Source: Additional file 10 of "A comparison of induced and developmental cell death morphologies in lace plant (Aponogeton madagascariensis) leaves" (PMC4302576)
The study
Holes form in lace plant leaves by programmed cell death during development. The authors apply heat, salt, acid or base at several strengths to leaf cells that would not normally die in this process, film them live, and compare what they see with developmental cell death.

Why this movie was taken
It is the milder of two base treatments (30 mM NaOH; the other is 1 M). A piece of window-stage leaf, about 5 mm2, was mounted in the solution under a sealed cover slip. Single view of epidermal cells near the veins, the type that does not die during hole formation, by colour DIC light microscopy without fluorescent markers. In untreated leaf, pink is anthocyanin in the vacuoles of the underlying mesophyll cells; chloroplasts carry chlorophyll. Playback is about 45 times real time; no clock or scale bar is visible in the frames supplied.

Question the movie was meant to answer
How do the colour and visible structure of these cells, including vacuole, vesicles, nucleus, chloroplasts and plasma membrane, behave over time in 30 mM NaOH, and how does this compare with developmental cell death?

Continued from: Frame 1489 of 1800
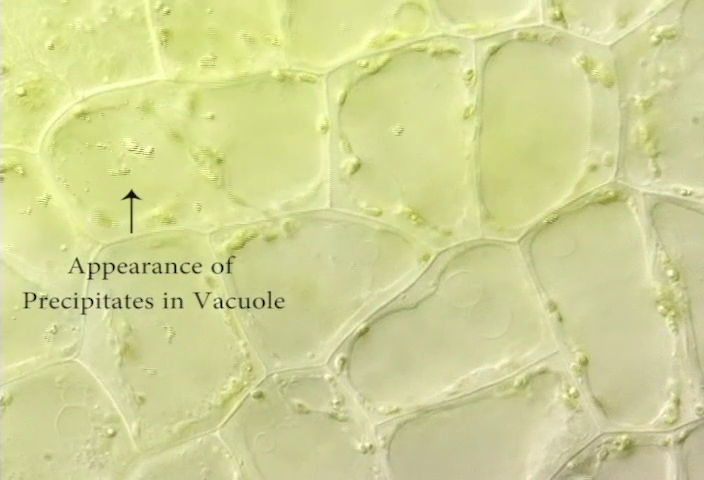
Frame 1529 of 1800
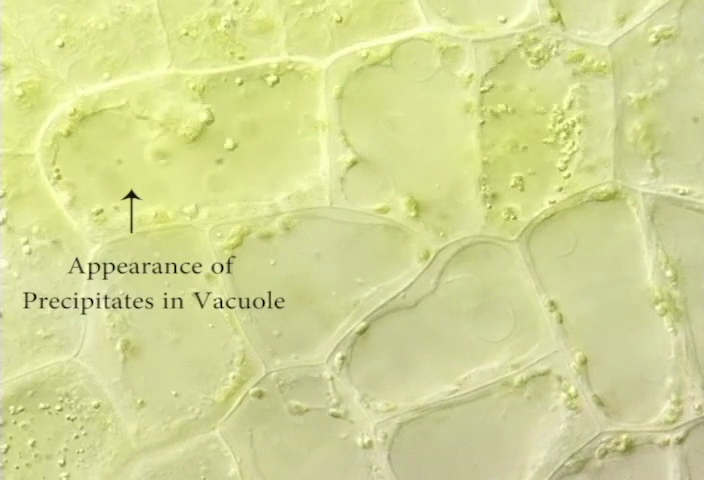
The epidermal cells cross a chemical threshold abruptly and cell by cell. Two cells along the row from the labelled cell, a clear vacuole fills with granules within about six frames; they enlarge or clump, then gather near the rounded edge. That smooth edge fades late, so the tonoplast may be breaking. The cell at the lower-left corner loses its circular profile and fills with particles over the same period, while the cells around these two stay clear. Rapid nucleation as alkali enters the sap fits better than organelles simply drifting into view.

In the labelled cell, particles blur as they leave focus or settle along the edge, and a curved layer bearing chloroplasts and granules stands inside the end wall, with a fold projecting into the lumen. It is probably cytoplasm lying along a tonoplast that has drawn inward.

Yellow-green deepens in the newly granular cell of the upper row and stops sharply at epidermal boundaries. My attribution to mesophyll anthocyanin alone was therefore too narrow: epidermal phenolics or flavonoids may also be yellowing in alkali. Irreversible damage now looks likely in these cells, but remains unproven.

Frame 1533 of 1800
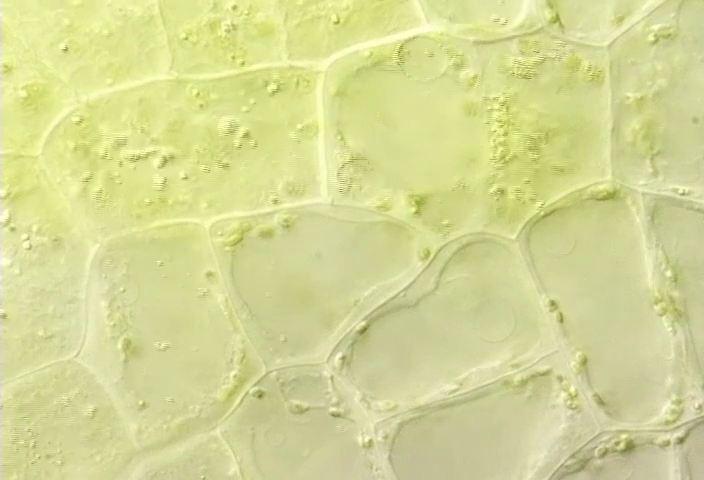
Two epidermal cells collapse almost together: the labelled cell and the granular cell two along the row. In the labelled cell the curved layer inside the end wall disappears within about three frames, and refractile bodies stand scattered across the lumen. In the other, the rounded vacuolar edge is gone, the granules now lie nearer the opposite wall, and the yellow-green extends into the former pale gap. This fits tonoplast rupture, with sap and precipitate spilling into the cytoplasm. Refocusing alone cannot explain it, because cells toward the lower right stay unchanged and equally sharp, although a short cut in the recording remains possible.

The released bodies keep shifting relative to the walls for a few frames before their layout settles. In the cell between, the vacuole remains clear and bounded, but round profiles stand at its top edge and a corner arc becomes a small circle. These are probably vesicles or tonoplast folds in a cell still holding together. Cells toward the lower right keep their oval and inner edges, so damage remains uneven.

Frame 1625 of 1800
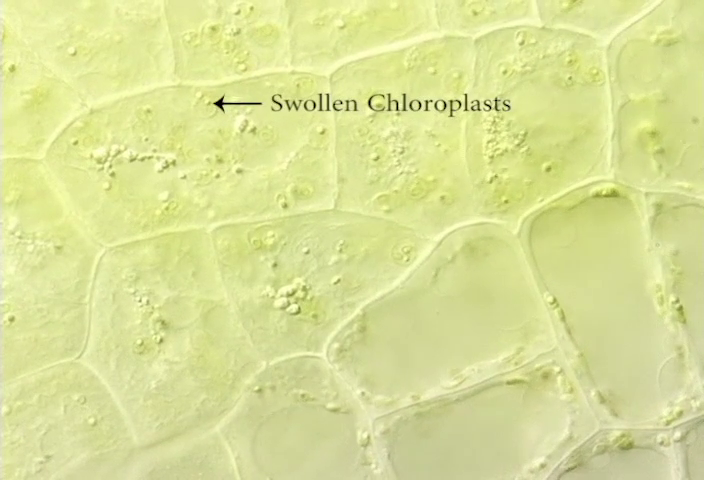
Epidermal vacuoles are now failing one after another, and precipitation comes first each time. The clear cell beside the elongated labelled cell fills with particles inside a rounded boundary, then abruptly loses that boundary about ten frames later. The cell below the labelled one follows, then its neighbour farther from the leading edge of yellowing, where a few specks become large bodies over some thirty frames, the sap yellows, and the bodies end up clumped. Alkali probably brings solutes out of the sap, then the tonoplast ruptures and sap mixes with cytoplasm.

Shared walls thin and shift slightly at each collapse, as if turgor were lost. Afterwards, chloroplasts appear as enlarged, ringed bodies, matching the authors' swelling label; their envelopes have probably lost osmotic control. In developmental death, lace plant chloroplasts are instead reported to lose chlorophyll and degrade (PMC3118178).

The inner edge seen in these cells behaves as tonoplast, because particles gather inside it and chloroplasts lie outside. Lower-right cells keep clear lumens, so damage is still spreading, but death in the collapsed cells is now likely.

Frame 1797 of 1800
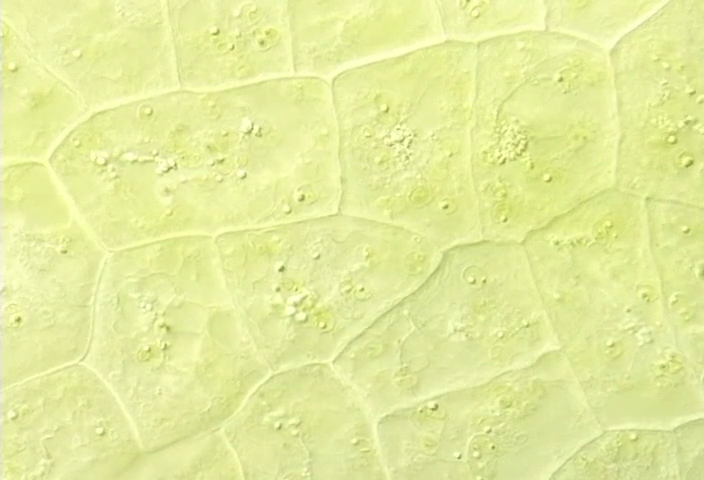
The wave of failure has now crossed the whole field, and probably few, if any, of the cells in view remain alive. The clear lower-right cells yellow gradually, then fill with specks. Their rounded vacuolar boundaries soon vanish, about thirty frames after the specks, and the particles end up scattered or clumped. The large bottom cell follows, then the cells at the far right, each precipitating before it collapses. This repeats the sequence seen earlier and fits alkali entering the sap before the tonoplast ruptures.

The walls report turgor. The far-right cell, already full of particles, still bows its wall into its collapsed neighbour, then the wall straightens when that cell fails. Precipitation alone therefore does not abolish turgor; membrane failure does.

Ringed, apparently swollen chloroplasts remain in the newly collapsed cells, unlike the chloroplast degradation reported in developmental death (PMC3118178). No clear plasma-membrane retraction or resolvable nuclear change appears, so this looks more like chemical failure than the orderly developmental programme, though DIC alone cannot exclude programmed steps.

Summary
Each epidermal cell is mostly vacuole. Turgor presses its thin, chloroplast-bearing cytoplasm against the wall, and tonoplast pumps normally keep the sap acidic. Times are frame numbers; the whole movie is about 45 minutes if it plays at 30 frames per second.

From frames 1 to about 930, the cells tolerated alkali. Chloroplasts moved unevenly, probably by surviving actomyosin transport, while strands, folds and vesicle-like profiles formed and faded, partly with focus. One corner contour closed into an oval by 640 and lasted, when in focus, to about 1240. Pink began to fall gradually near 900, was grey-green in the upper left by 1121 and yellow-green by 1349, an uneven front that probably tracks hydroxide entering the tissue.

Precipitates were labelled in one vacuole by 1385. In the upper-left cell, where pink went first, particles multiplied by 1437 and the vacuolar boundary vanished between 1471 and 1477. Two cells further in collapsed together at about 1530, and the rest followed: sap yellowed, particles appeared, the boundary vanished and walls relaxed. By 1797, the cells held scattered particles and swollen, ringed chloroplasts, and few if any were probably alive. Alkali apparently overwhelmed pH control first and membrane integrity later.

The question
The movie answers it partly. Colour is clear: pink fades to grey-green, then yellow-green (929, 1121, 1349, 1437, 1797). Vacuolar precipitation (1385–1720) and subsequent loss of the vacuolar boundary, probably tonoplast rupture (1477–1797), are well supported. Vesicle-like outlines (490–1240) fit the authors' label, but several appear or vanish at refocusing steps (847–850, 925–931, 1327–1330). Chloroplasts end swollen and ringed (1625–1797), whereas degradation and chlorophyll loss are reported in developmental death (PMC3118178). No plasma-membrane retraction was convincing, and the nucleus was never followed. Loss of pink resembles developmental death only superficially, since here the pigment turns yellow-green; tonoplast failure is shared, but precipitates and swelling suggest chemical, necrosis-like failure. In the paper's untreated movie, cells keep their pink and stay alive over 6 h, yet loose vacuolar aggregates appear there too, so a few granules alone are not specific. In the 1 M movie a colour front also crosses the tissue, with precipitates in the vacuole. No viability marker was used.

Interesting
1. The pale cell was already yellower than its neighbours at frames 1 and 521, was strongly yellow-green by 1437, and precipitated (1507) before the cell between it and the labelled one (about 1540). Its sap may contain more flavonoids or buffer less. The pattern is clear; the cause is a guess. Measure vacuolar pH with a ratiometric dye and flavonoids by microspectroscopy, cell by cell.

2. Precipitation preceded collapse repeatedly, and one particle-filled far-right cell still bowed its wall into a collapsed neighbour, so its membranes were probably still holding turgor. Collapse trailed the local loss of pink by about 370–390 frames in the upper and left cells and about 490–510 in the lower right, so cells may share a similar endurance once pH control goes, or alkali may arrive more slowly farther in. I am fairly confident of the order, less of the cause. Combine tonoplast and plasma-membrane markers with a viability dye, and identify particles by Raman or X-ray microanalysis.

3. Chloroplasts kept rearranging unevenly for roughly the first half, before the colour change. Cytoplasm may resist alkali until buffering fails, or hydroxide may simply arrive late. I am moderately sure transport was active. Test with an actin inhibitor and simultaneous cytosolic pH imaging.

